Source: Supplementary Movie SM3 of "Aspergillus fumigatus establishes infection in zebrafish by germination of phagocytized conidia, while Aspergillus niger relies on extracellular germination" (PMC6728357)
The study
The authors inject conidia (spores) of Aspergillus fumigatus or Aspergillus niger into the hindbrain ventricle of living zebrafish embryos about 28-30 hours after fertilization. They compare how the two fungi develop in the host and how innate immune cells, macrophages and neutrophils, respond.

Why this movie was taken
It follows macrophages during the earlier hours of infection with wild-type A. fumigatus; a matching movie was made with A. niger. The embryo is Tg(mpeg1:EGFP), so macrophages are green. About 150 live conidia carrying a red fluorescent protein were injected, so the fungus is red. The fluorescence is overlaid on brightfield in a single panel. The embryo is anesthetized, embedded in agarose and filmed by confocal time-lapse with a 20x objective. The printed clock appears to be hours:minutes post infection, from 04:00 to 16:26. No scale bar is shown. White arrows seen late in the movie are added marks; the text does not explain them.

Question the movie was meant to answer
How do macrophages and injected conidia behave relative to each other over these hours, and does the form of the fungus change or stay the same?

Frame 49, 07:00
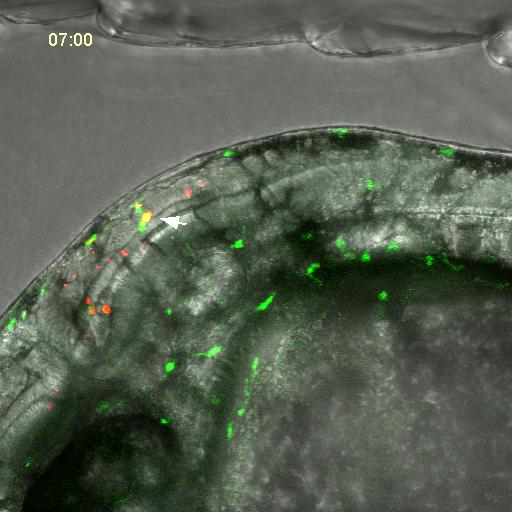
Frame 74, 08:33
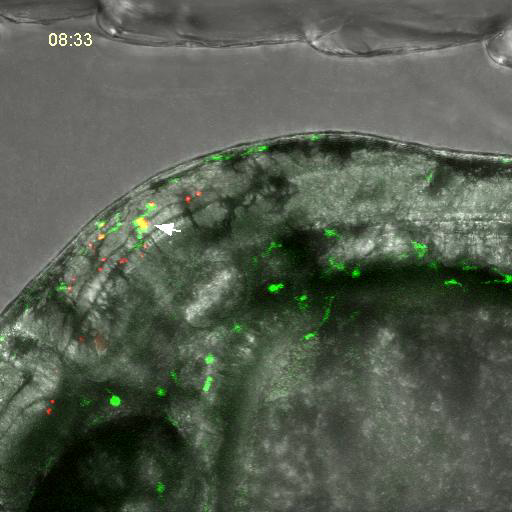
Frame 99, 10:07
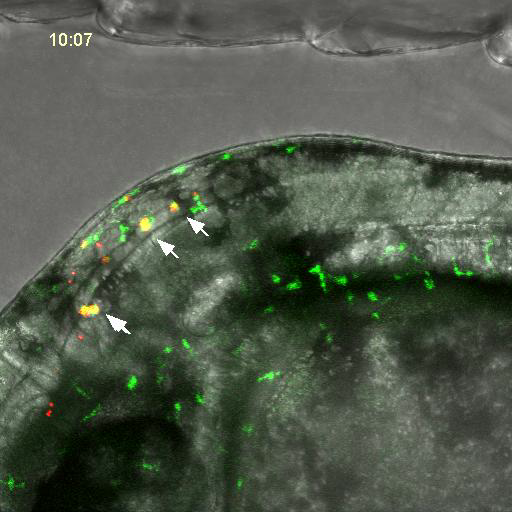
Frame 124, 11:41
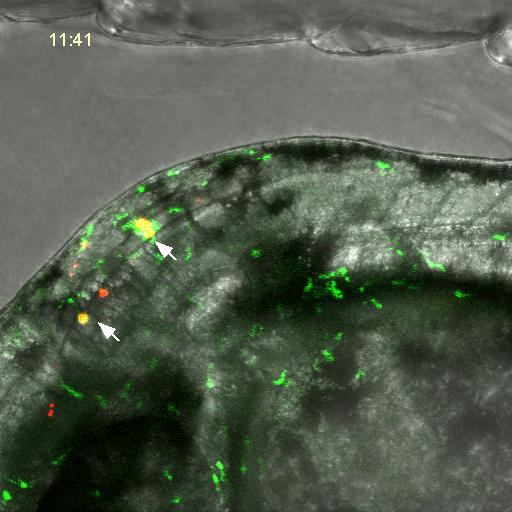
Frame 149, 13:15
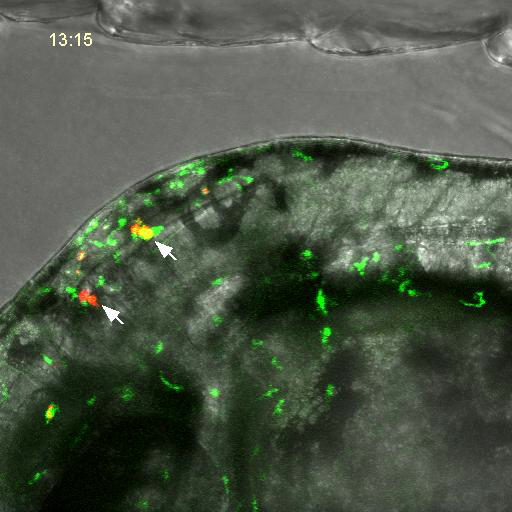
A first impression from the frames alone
Separate spore carriers coalesce into one aggregate within about a quarter hour. Seen: at 10:22 the central carrier, a neighbour toward the tail and a spore-bearing patch farther forward are separate. By 10:37 both neighbours have gone from their places and the central fungal mass is larger, then macrophage signal thickens and radiates around it by 11:26. Growth of conidia cannot be this fast. Inference: carriers clustered, fused or handed over cargo. Near-simultaneous arrival from two sides hints at an attracting signal from the central cell, although the journeys themselves are only coarsely resolved.

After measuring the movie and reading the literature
Spore-carrying macrophages pull together into one clump
In one event in one living zebrafish embryo, separate packets of mould spores overlapping with macrophages came together in about eight minutes into one clump that lasted for hours; whether the cells clustered, fused or passed spores on cannot be told.

Said first: the tests that would separate clustering, fusion and spore transfer need membrane and nuclear labels in z-stacks, and cannot be run on this film. A test of attraction was not made, and the macrophage-free films were not opened. What follows is one event in one embryo.

The joining itself is seen. At 10:26 four fungal packets lie in the dorsal hindbrain, overlapping green macrophage signal. At 10:30 they are still apart, at 10:33 the flanking packets are moving in, and at 10:37 there is one mass. It takes about two frames, 7.5 minutes. Of three neighbours, only the tail-side one is tracked clearly into the mass; the satellite and forward packets are assigned by position and signal. The separate objects sum to 426 or 371 units and the single mass holds 412-419. The balance is rough, since a quarter or more of the red pixels are saturated and local red peaks at frame 106 and later dips. The picture did not shift by more than 0.2 pixel, but sharpness stepped down and another carrier dimmed at the same time, so some depth change accompanied the event. It cannot explain opposite movements that are visible before the objects touch.

Macrophage area near the clump rises from a mean of 612 to 1143 pixels after the merger. It was already 804 just before, and had climbed for hours. I therefore do not claim that merging comes before recruitment.

Packing of several loaded macrophages is the best reading. The clump is later lobed and a piece sits apart, and Rosowski and colleagues show junctions and separate nuclei inside such clusters. The source authors, however, read a later cluster as inside one macrophage. Fusion and transfer stay open.

Of five other films, one shows a clear like event: in A. fumigatus ΔglfA a large carrier takes in two neighbours in under an hour. The wild-type neutrophil film shows gradual gathering but cannot be counted. Two A. niger films showed none on sheets, without measurement. One film starts too late.

The authors know the outcome: their legend for this film describes laden macrophages forming discrete clusters surrounded by others, marked with arrows. They put completion mostly by 7 hours; this joining is later. Clusters around fungal spores in zebrafish are established. What remains is a well-resolved example of how one such cluster grew, of modest interest.

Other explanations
1. Macrophage fusion (about 10%): would give one body. For: the authors' Fig 4E reading of one macrophage holding a large cluster. Against: later lobes and partial splitting. Not excluded without nuclei.
2. Hand-over of spores or engulfment of dying carriers (about 13%): transfer between macrophages is published for this fungus (cited). Against: whole packets move, and no donor is seen leaving empty. Not excluded.
3. Overlap in projection (about 5%): the joint mass stays together for hours. A simultaneous dimming elsewhere keeps this open.
4. Growth (about 1%): two frames are too short and the neighbours vanish as the mass gains their signal.
5. Drift or display artefact (about 1%): shift at most 0.2 px.
Attracting signal from the central cell: not tested; no comparison of directions was made, and 1 event cannot show it.

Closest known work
Nearest: PMC6728357 (source; passages, Fig 4 and supplement opened): same film, laden macrophages forming discrete clusters surrounded by other macrophages, and gradual cluster formation. Left as new: the speed and late time of one joining of already loaded carriers, with approximate signal balance.
PMC6091969 (opened): same fungus and host, dense macrophage clusters from 1 dpi, junctions within a cluster at 3 dpi. Differs: assembly over minutes is not in the passages read.
PMC4631785 (opened): real-time phagocyte clustering around live Mucor spores in zebrafish hindbrain; different fungus, and cells gather on spores.
PMC5874920 (opened): such Mucor clusters called innate granulomas.
PMC6746390 (opened): neutrophil-to-macrophage shuttling of conidia; macrophage-to-macrophage transfer not seen in its early window.
PMC5114448 (not opened, known from citations): lateral transfer of A. fumigatus between macrophages.
PMC4509513 (abstract only): new macrophages engulf infected dying ones in mycobacterial granulomas.

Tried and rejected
Drift as cause: rejected. A strict mass balance: not claimed, because of saturation, a 371-486 scatter and the later fall. Merger strictly before recruitment: withdrawn, because green was already raised at frame 105. SM4 as a countable replicate: rejected, red total swings about 500 to 1300. The dorsal packet in SM8: rejected, faded. Anterior pair meeting at frames 142-160 in SM3: looks like another joining, but red rises, so not counted. No physical speed given, because the movie has no scale bar. Not run: direction test for attraction, the same segmentation on the A. niger films, and the macrophage-free (pu.1) films as a negative control.

